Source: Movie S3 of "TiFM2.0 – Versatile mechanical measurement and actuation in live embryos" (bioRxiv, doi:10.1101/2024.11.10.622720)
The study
The authors build a tissue force microscope that inserts one or two soft cantilever probes vertically into living chicken and zebrafish embryos. Motors move the probe holders while the probe tips are imaged, so forces can be applied to tissue and estimated from probe deflection.

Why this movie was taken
It tests whether two synchronised probes can mechanically act on the folding neural tube. A chicken embryo (about stage HH11) has one probe in the ectoderm lateral to the neural folds on each side (k = 0.2 N/m). The probes are driven in steps, both towards and away from each other. Single greyscale view from a wide-field microscope, imaged from below; anterior is up. The two parallel bright tissues in the middle are the neural folds; the small dark spots on either side are probably the probes. No fluorescent marker is stated for this movie. Clock in mm:ss, 00:00 to 08:19, about 0.1 s per frame on average; many frames are near-duplicates. Scale bar 100 µm.

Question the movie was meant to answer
How do the neural folds and surrounding tissue respond, if at all, as the probes are moved?

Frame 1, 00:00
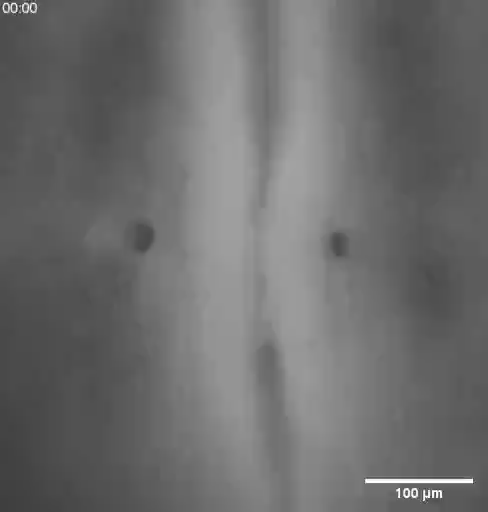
The neural folds of this roughly HH11 chick embryo are the two raised edges of the neural plate, here lying almost against each other across the dorsal midline. From work in chick and other vertebrates, the neuroepithelium bends as its cells constrict apically through actomyosin and change shape at hinge points, while the flanking surface ectoderm and mesoderm help bring the folds together. The folds then meet, fuse and separate from the ectoderm, which seals over the tube. In the chick spinal region they first touch at several separate points, with unfused gaps between them (PMC13680966).

Here the folds are closest between the two probes, where the dark groove narrows to a faint seam, and they stay apart by about 25 µm anteriorly and posteriorly. One such contact point between two gaps would look like this, but the seam could also be close apposition only; this unlabelled view cannot show whether the epithelia have fused.

The dark spots, probably the probe tips, sit in the ectoderm about 180 µm apart, the one on the right of the view nearer the midline. Force must therefore reach the folds through ectoderm and underlying tissue. Moving the probes inward or outward tests how well these tissues are coupled, whether the folds can be pushed together or pulled open, and whether they recoil elastically or keep the deformation. This frame serves as the starting geometry, though any preload is unknown.

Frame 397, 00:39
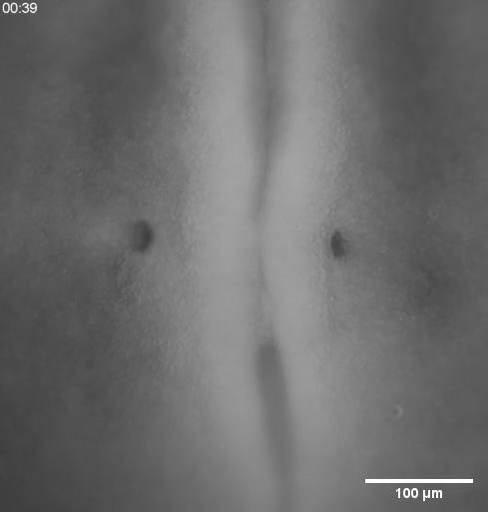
The folds and the flanking ectoderm hold still over these 40 seconds. Both probe tips stay about 180 µm apart and the groove keeps its shape, so this is a resting baseline with no visible drive step yet. Neither fold creeps or recoils, which suggests that the tissue and any load left from probe insertion are close to balance on this timescale. In cultured chick embryos the gaps between contact points close over 20–30 minutes (PMC13680966), so the folds' own movement should be negligible here, and a shift within seconds of a probe step could be credited to the probe.

The clearer image (the first frame was heavily compressed) shows the folds drawn close over roughly 110–120 µm, from the tapering anterior groove to the blunt start of the posterior gap. A narrow, shallow groove still runs through most of this stretch and disappears only for about 10 µm level with the tips, so true contact may be very short. The fold beside the nearer probe bows toward the midline. That bend could be its natural shape or a preload from that probe; only its response to probe movement could help tell these apart.

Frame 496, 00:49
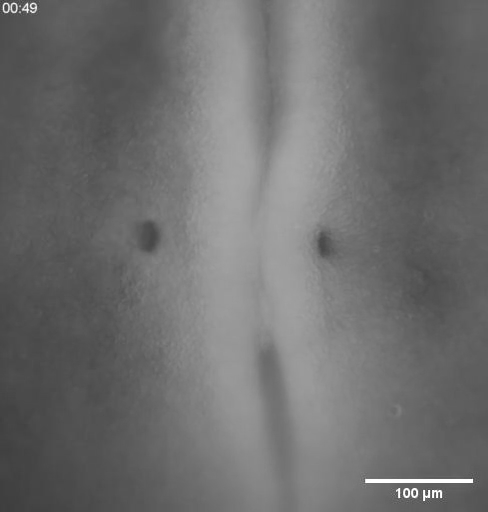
The flanking ectoderm is now being pushed toward the midline, as the probes begin their inward drive. The tips close from about 180 to 160 µm in two quick steps, at 00:40 and 00:49, with several seconds of very slow drift between. The tip nearer the midline moves about 12–13 µm and the other about 5 µm. The holders are out of view, so this could reflect unequal drive or more bending of one probe against stiffer tissue.

Beside the nearer probe, the outer flank of the fold is indented while the midline seam hardly moves. The fold probably takes up the push by compressing and bending against its apposed neighbour, although some tissue may shift out of the focal plane. Lateral to this probe, the ectoderm shows faint radiating lines and shifts slightly medially, suggesting it is being stretched behind the tip.

The folds are also being pinched together along the axis. The stretch with no visible groove lengthens from about 10 to 50 µm, and the front of the posterior gap narrows by a few micrometres. This follows the step within a second, so it is mechanical apposition and not fusion. The fold's bend deepens under load, making preload plausible but unproven.

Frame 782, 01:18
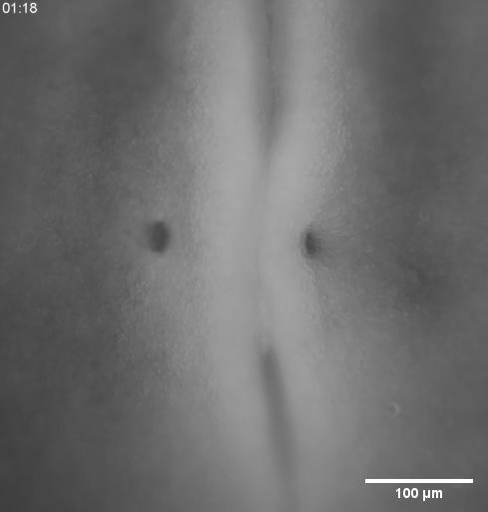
The folds are yielding to a deeper inward push, and the strain now reaches well along the midline. The tips finish the earlier step at about 157 µm by 00:50, ease in to about 150 µm by 01:03 and hardly move after that, until a new quick step at 01:17 takes them to about 139 µm. The nearer tip moves about 12 µm overall and the other about 9 µm, so the asymmetry lies mainly in the last move.

The fold beside the nearer tip is more sharply indented and narrower there, while the seam shifts medially by only a few micrometres. Its neighbour probably braces it, though tissue could also be displaced in depth. On the other side, the intervening ectoderm shortens and cushions the fold. Radiating lines lateral to the nearer tip strengthen, consistent with ectoderm pulled taut.

The groove is now lost over roughly 120 µm, and even 150 µm posterior to the tips the gap has narrowed from 27 µm at rest to about 21 µm, so force travels along the folds; this is not evidence of fusion. The slowing approach between steps, about 7 µm over some 15 s, suggests that the tissue relaxes under load, though slow motion of the probe drive could look similar.

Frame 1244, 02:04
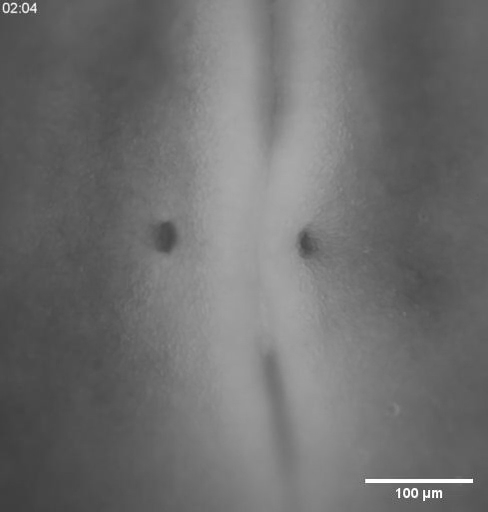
The tissue between the probes yields a little further, then settles into a held, compressed state. The tips close from about 139 to 127 µm, with the fastest part before 01:25, a slower approach until roughly 01:40, and almost no change after that. This time the farther tip moves more (about 7 µm, against 5 µm), so the earlier asymmetry is not fixed, and the ectoderm beside that tip takes more of the added compression.

The slowing approach repeats the one after the previous step and fits viscoelastic creep: cells and matrix rearrange slightly under load, letting the bent soft probes straighten inward. Slow motion of the drive could look the same, since the holders are out of view, and a jump of about 2 µm in the farther tip at 01:22 could be a small drive step or a local slip.

The fold beside the nearer tip stays sharply indented and its lateral ectoderm still shows radiating lines, consistent with sustained tension. The folds stay pinched: the groove is lost over about 135 µm and the gap 150 µm posterior to the tips eases from 21 to 19 µm. Nothing here reports fusion.

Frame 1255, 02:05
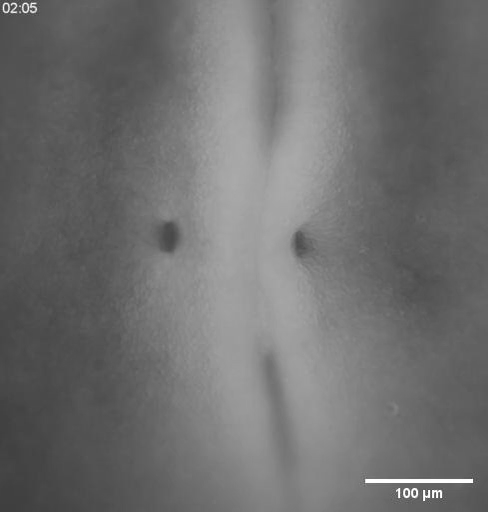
The neural folds and flanking ectoderm take up another quick inward push, which ends the compressed hold. Within about a second the tips close from about 127 to 120 µm, with the nearer tip moving 5–6 µm and the farther one about 2 µm. Such a fast move is best read as a new drive step; its contrast with the earlier slow approach makes creep a more likely reading of that phase, without proving it.

The fold beside the nearer tip is indented further and thins between tip and seam, while the seam hardly shifts, so its apposed neighbour is probably still bracing it. Lateral to that tip, the dark spot now trails into a wedge with sharper radiating lines, suggesting that the ectoderm is stretched or puckered behind the probe; a small local tear cannot be excluded.

The pinched stretch of folds extends anteriorly by roughly 15 µm, to about 150 µm, while the posterior gap narrows by only about 1 µm. The change comes with the step, so it is mechanical apposition, not zippering.

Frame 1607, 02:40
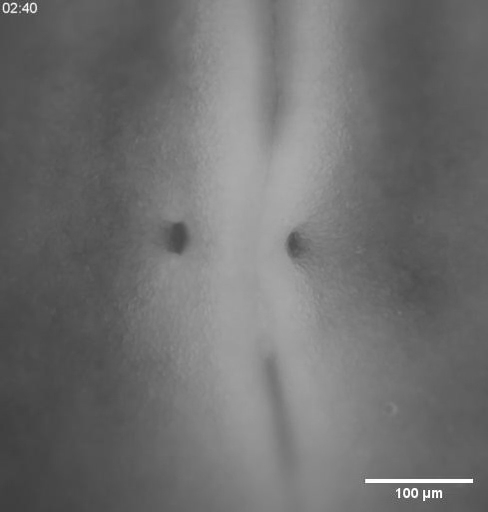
The flanking tissue yields further to the inward push, and the ectoderm beside the farther tip now takes up more of the motion. The tips close from about 120 to 105 µm, the farther one moving about 9 µm and the nearer one 5–6 µm. Most of the nearer tip's motion is over by about 02:16, whereas the farther tip keeps advancing, partly in small jerks of under 1 µm, until about 02:30, and then both slow.

The nearer tip probably stalls because its fold is already thinned and braced against its neighbour, while the wider ectoderm on the other side still has room to shorten. Unequal drive is an alternative. The gradual approach fits slow tissue yielding, and the jerks could be local slips, but small successive drive steps would look similar.

Lateral to the farther tip, a dark wake has lengthened, suggesting that the ectoderm there is now also being stretched or dented. The pinched stretch stays at about 150 µm and the gap 150 µm posterior to the tips at about 17 µm, against 27 µm at rest. About 70 µm of total tip closure has therefore squeezed the folds together well beyond the probes, without evidence that they fuse.

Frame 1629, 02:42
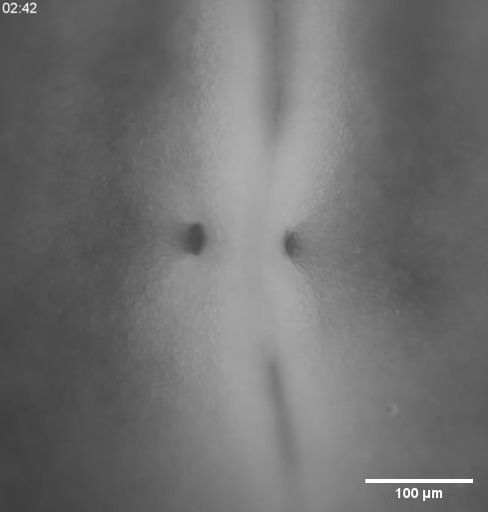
The flanking ectoderm takes another fast inward push, and this time load appears to cross the folds. The tips close from about 105 to 85 µm within roughly two seconds. Both first advance 3–5 µm; the farther tip then jumps another 13 µm or so while the nearer one slips back by about 2 µm.

During that jump, the seam and groove shift about 2 µm toward the nearer probe. The folds may therefore be transmitting the push and bending that soft probe backward, acting as a coupled column. Tissue far lateral to the nearer probe moves by less than 1 µm over the same time, so this is not a drift of the whole field, but the shift is small and the reading stays tentative.

The ectoderm between the farther tip and its fold shortens most, while the wake and faint converging lines lateral to that tip deepen, consistent with tissue drawn taut behind it. The jump suggests an unequal drive step, although abrupt local yielding or a tear is possible. The posterior gap stays open, with no visible zippering.

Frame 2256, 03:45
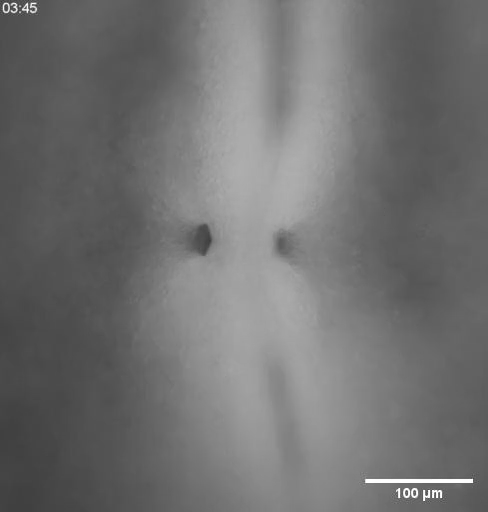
The tissue between the probes keeps yielding after the jump, at a steadily falling rate. The tips close from about 87 to 72 µm, with nearly half of that by 02:52 and the rest spread over the next 50 s or so. This resembles the earlier slow approaches and fits viscoelastic creep, with cells and matrix probably rearranging while the bent soft probes straighten, although small drive steps remain possible.

The nearer tip moves about 9 µm and the farther one about 7 µm, so the fold that seemed braced in earlier notes still has room to compress, or is being displaced in depth.

By 03:45 the ectoderm's surface texture and the radiating lines have blurred while the farther tip looks sharper. A change of focus or a tissue shift in depth could cause this, so the faded lines do not show that tension has dropped.

The posterior gap remains open, so sustained compression still produces no clear zippering.

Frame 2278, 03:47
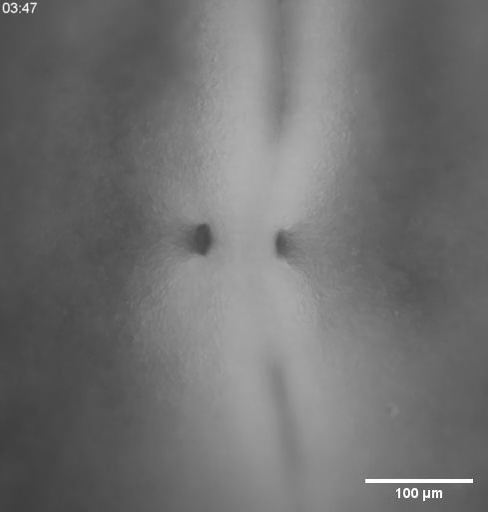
The tissue holds its compressed shape over these two seconds. The tips stay about 72 µm apart, and neither the seam nor the two gaps shifts measurably. The ectoderm's surface texture blurs further and then returns while nothing moves laterally, so the blur in the previous note was most likely a change of focus, not tissue sinking or relaxing.

With the surface sharp again, fine lines fan laterally from both tips, more clearly than at 03:45. The ectoderm is therefore still drawn toward both probes, consistent with sustained tension or puckering behind them; a small tear at either tip still cannot be excluded.

The farther tip stays sharp when the ectoderm and the nearer tip blur, so the two probes probably contact tissue at different depths. That could contribute to their unequal movements in earlier steps, since a deeper tip would load more of the underlying tissue, but this view cannot show which is deeper.

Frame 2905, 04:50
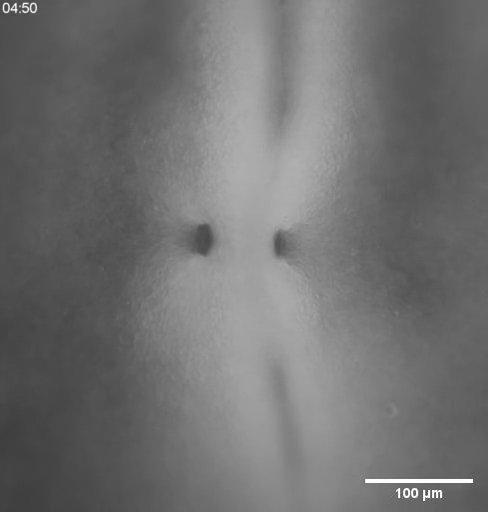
The tissue between the probes has almost stopped yielding. Over this minute the tips close only from about 72 to 69–70 µm, each drifting inward by roughly 1 µm with no visible step, against about 15 µm in the minute after the last jump. This long, fading tail strengthens the creep reading of that phase, although very small drive steps remain possible.

The near-plateau suggests that the folds and ectoderm resist like a viscoelastic solid on this timescale: cells and matrix rearrange at first, then elastic resistance probably balances the bent probes. Alternatively, the probes may have nearly straightened, leaving little force; with the holders out of view, the two cannot be separated.

The indented fold does not push back, and fine lines still fan laterally from both tips, so the ectoderm remains deformed behind them. The anterior groove and posterior gap keep their outlines, so another minute of squeezing brings no visible zippering. Only withdrawal will show how much of this deformation is recoverable.

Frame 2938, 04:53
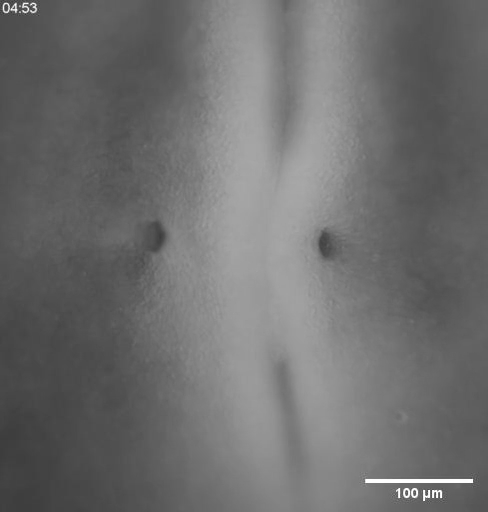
The folds and flanking ectoderm spring most of the way back as the probes retract. The tips part from about 70 to 155 µm, essentially all by 04:51, far faster than the preceding creep. That speed fits an outward drive step, with stored elastic strain in the tissue probably helping.

The fold beside the nearer tip regains width and loses its sharp indentation, and the ectoderm between the farther tip and its fold re-expands. The converging lines lateral to both tips shrink, supporting stretch or puckering over a large tear. About 80% of the tip closure is reversed. The remaining 20–25 µm could be incomplete withdrawal, slow recovery or lasting rearrangement; a small fan persists beside the nearer tip, and a rough patch posterolateral to the farther one looks darker than at rest, so local damage there cannot be excluded.

The folds stay apposed between the probes and are not pulled open. The anterior groove tapers about 20 µm farther posteriorly, so part of the pinching reverses at once, although focus may contribute. The gap 150 µm posterior to the tips, by contrast, stays at about 18 µm against 27 µm before the push, so the squeeze persists away from the probes for now.

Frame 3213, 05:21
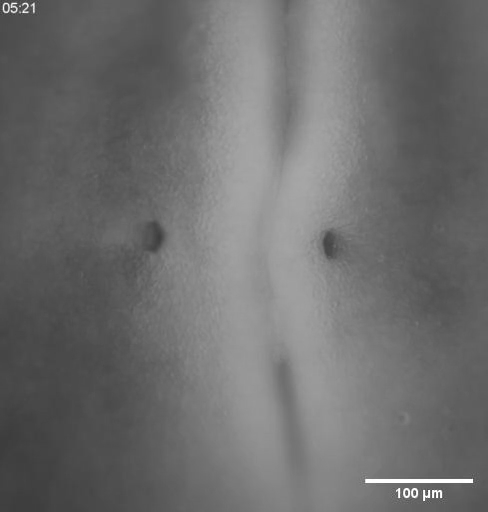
The folds and flanking ectoderm keep relaxing outward, now slowly and without a visible step. The tips part from about 158 to 163 µm, the nearer one moving 3–4 µm and the farther one 1–2 µm, with the nearer tip's motion fastest early on. Specks on the ectoderm beside the nearer probe also shift laterally, so the tissue itself is recoiling. This slow tail after the fast spring-back fits delayed viscoelastic recovery, as cells and matrix rearrange back, although small outward drive steps remain possible.

The seam between the probes, barely visible just after withdrawal, becomes a clearer dark line linking the anterior groove and posterior gap. The folds' apposed edges are probably easing apart or the groove between them deepening, which argues against squeezing having fused them; a slight focus change could contribute.

The tips remain about 17 µm short of their starting separation, and the fan beside the nearer tip persists, so recovery or withdrawal is still incomplete.

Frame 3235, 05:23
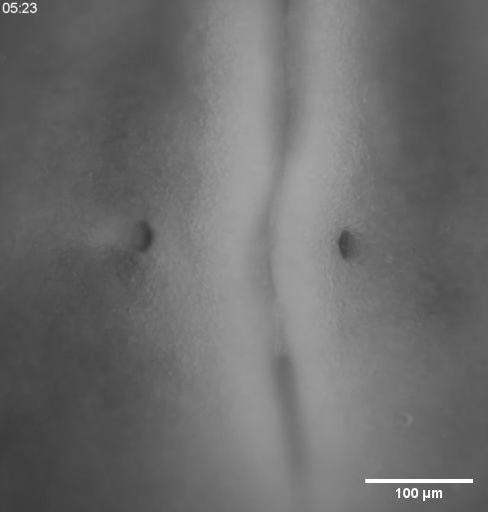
The probes have begun pulling the tissue apart, and the folds are separating. In about two seconds the tips part from about 160 to 185 µm, roughly half of it by 05:22, passing the starting 180 µm. This speed marks renewed outward drive, not the slow recoil just seen. The nearer tip moves about 15 µm and the farther one about 10 µm.

The seam between the probes widens into a dark groove, with the fold beside the nearer tip shifting laterally by about 5 µm. The ectoderm therefore transmits pull to the folds, whose edges there were probably apposed rather than firmly fused. A paler stretch persists just anterior to the posterior gap and could be a tissue bridge or the groove floor.

Ectoderm lateral to the nearer tip moves outward too, less with distance, and its fan shrinks as that stretch is released. Because the probes are being driven outward again, passing the starting separation does not show whether the earlier shortfall was incomplete withdrawal or lasting deformation. The gap 150 µm posterior to the tips is still only about 23 µm wide against 27 µm at rest, although the tips are now as far apart as at the start, so some of the squeeze has outlasted the push.

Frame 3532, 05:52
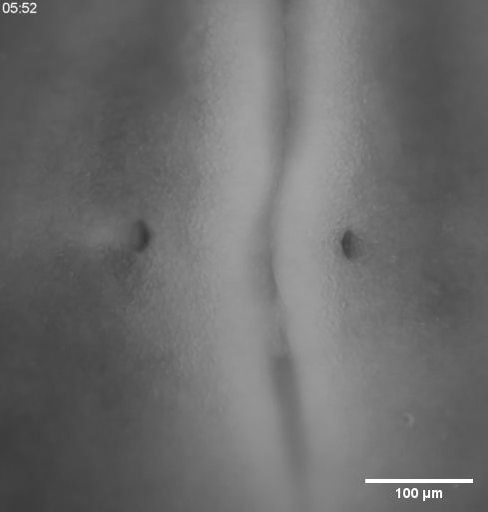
The folds and flanking ectoderm keep giving way to the outward pull, more slowly than in the preceding step. The tips part by about 6 µm, to roughly 194 µm, each moving about 3 µm. Most of this comes in the first 10–15 s, with almost none afterward. That decelerating approach mirrors the creep under compression, so cells and matrix probably rearrange under tension too, although small drive steps remain possible.

The midline groove between the probes broadens slightly and darkens, and the front of the posterior gap widens by a few micrometres. The pull therefore seems to spread along the folds beyond the level of the tips, though a small focus change could contribute. Specks on the ectoderm just lateral to the nearer tip also shift outward, showing that tissue moves with the probe.

The pale, finely textured stretch between groove and gap survives roughly 50 µm long. It could be a bridge of adhering or fused tissue resisting the pull, or simply the groove floor; it has not visibly torn.

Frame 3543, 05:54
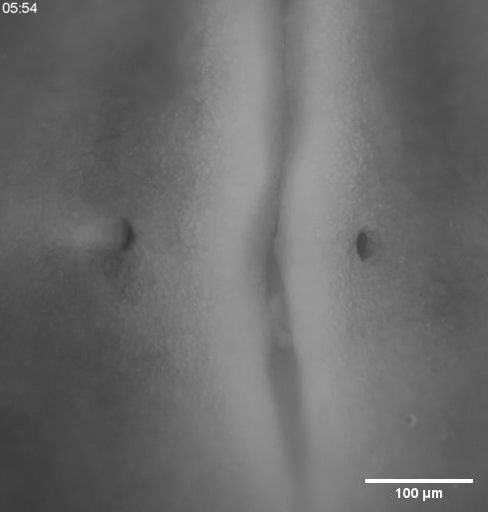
The folds are being pulled farther apart by a new outward step, and their separation now extends clearly along the midline. The tips part from about 194 to 219 µm, almost all by 05:53, each moving about 13 µm. Near the posterior gap's front, the opening widens from roughly 20 to 28 µm, so tension applied beside the folds reaches well posterior to the tips.

The fold beside the nearer tip shifts laterally by only about 5 µm, so the intervening ectoderm stretches and absorbs much of the pull. Specks just lateral to that tip move about 9 µm, but one farther posterolateral barely moves, showing how displacement fades with distance.

That fold's medial bow flattens, leaving a small notch and a sharp dark crease on its edge, possibly a local adhesion under strain, an overhang or a small tear. The pale stretch darkens and becomes patchier, and its posterior edge retreats anteriorly by about 8 µm. A thinning bridge or an exposed groove floor would both fit; no rupture is evident.

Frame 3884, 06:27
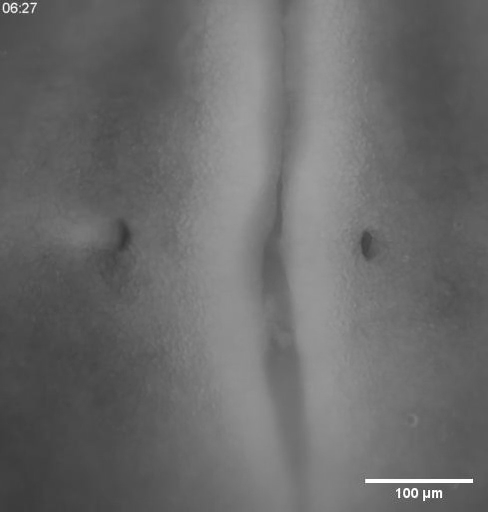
The folds keep easing apart under sustained pull, with no new visible step. The tips part from about 219 to 226 µm, each moving 3–4 µm and slowing after the first 10–15 s. This repeats the creep seen after the previous outward step, although small drive steps remain possible.

The groove just posterior to the tips widens from roughly 14 to 24 µm, as much as or more than the added tip separation, so the folds are now taking up much of the slow opening instead of the ectoderm simply stretching. Part of this apparent widening could be fold edges rolling outward or coming into better focus. Ectodermal specks lateral to the nearer tip move about 3 µm with it; the far posterolateral one shifts only about 1 µm.

The crease beside the notch becomes a slit about 50 µm long, extending anteriorly, so the seam is probably unzipping there. The pale patch stays in place without visibly tearing as the folds separate around it, which slightly favours groove floor over a taut bridge.

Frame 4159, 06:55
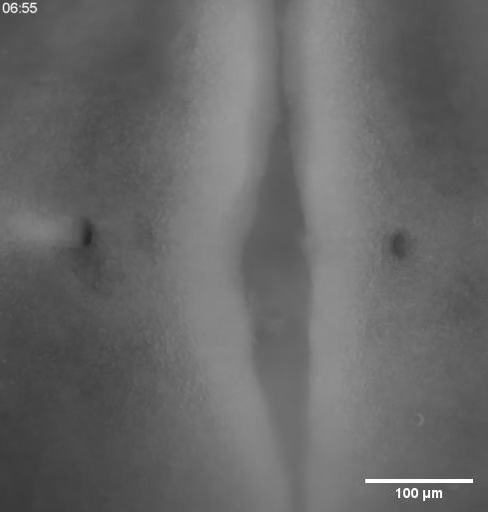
The folds give way to two further outward steps, and the seam between the probes opens into a lens-shaped gap. The tips part from about 225 to 255 µm by 06:33, creep about 6 µm until 06:53, then jump to about 288 µm by 06:55. Just posterior to the tips, the groove widens from about 23 to 43 µm, then to 63 µm. The folds therefore take up nearly two thirds of the added separation, with the ectoderm stretching to supply the rest, more on the farther probe's side.

The slit's walls separate cleanly and its anterior end advances roughly 55 µm, so any adhesion there was weak. The pale patch about 80 µm posterior to the tips behaves differently. At the first step it is drawn out within about two seconds into a band across the gap that reaches the nearer fold, and over the next 20 s that end thins and lets go, leaving the patch on the farther side. This favours a weak tissue bridge or adhering cells over groove floor, although its depth cannot be seen. A small bump travels with the fold beside the nearer tip, possibly another former contact point.

The opening fades about 200 µm posterior to the tips, where the gap keeps its resting width of 20–25 µm, but the far posterolateral ectoderm beside the farther probe now shifts about 5 µm per step, showing wider spread of strain.

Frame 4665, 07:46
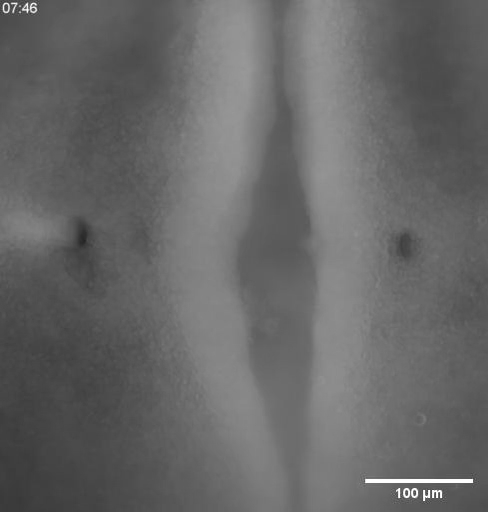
The folds keep opening under the held pull, and nearly all the yielding is now at the midline. The tips part from about 288 to 300 µm, fastest in the first 10–15 s and slowly thereafter, with no visible step. Over the same time the gap just posterior to the tips widens from about 63 to 72 µm. Each fold edge moves laterally by 4–5 µm, about as far as its own probe, so the intervening ectoderm hardly stretches further and each flank shifts almost as a unit. The folded neuroepithelium is probably slowly unbending as its cells and matrix rearrange, although slow motion of the drive remains possible.

The anterior end of the opening advances only slightly, and about 200 µm posterior to the tips the gap keeps its resting width, so unzipping has nearly stopped. The pale patch shifts roughly 5 µm with the fold beside the farther tip, as expected if it stayed attached to that side after parting from the other. No new tear is evident.

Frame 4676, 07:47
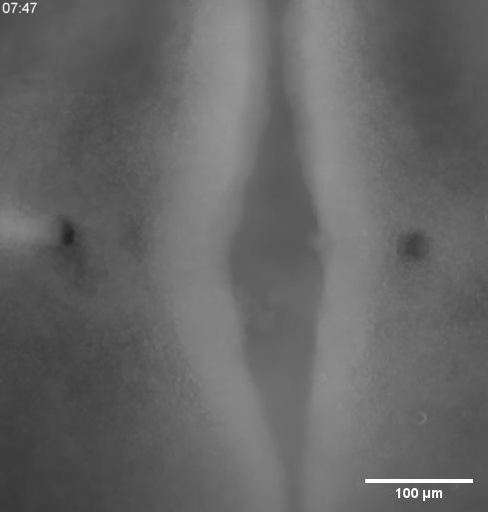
The folds give way to another outward step, ending the slow yielding. Within about a second the tips part from 300 to about 322 µm, the farther one moving about 14 µm and the nearer one 8–9 µm. The gap just posterior to them widens from about 72 to 86 µm, so the midline again takes up nearly two thirds of the opening.

Both fold edges shift laterally by about 7 µm despite the unequal pull. The nearer flank therefore moves almost as a unit, whereas on the farther side the ectoderm stretches by about 7 µm. A speck beside that fold moves only as far as the fold itself, placing most of this stretch closer to the probe.

The opening broadens toward its anterior end, probably as the neuroepithelium unbends there too, but the folds stay close posteriorly. The pale patch again moves about 5 µm with the farther fold, consistent with attachment to that side. The ectoderm around the nearer tip now yields: the dark spot there broadens abruptly from about 18 to 27 µm, with ragged edges. The insertion hole has probably torn wider, although tilting of the probe or a change in its depth could also enlarge the dark area.

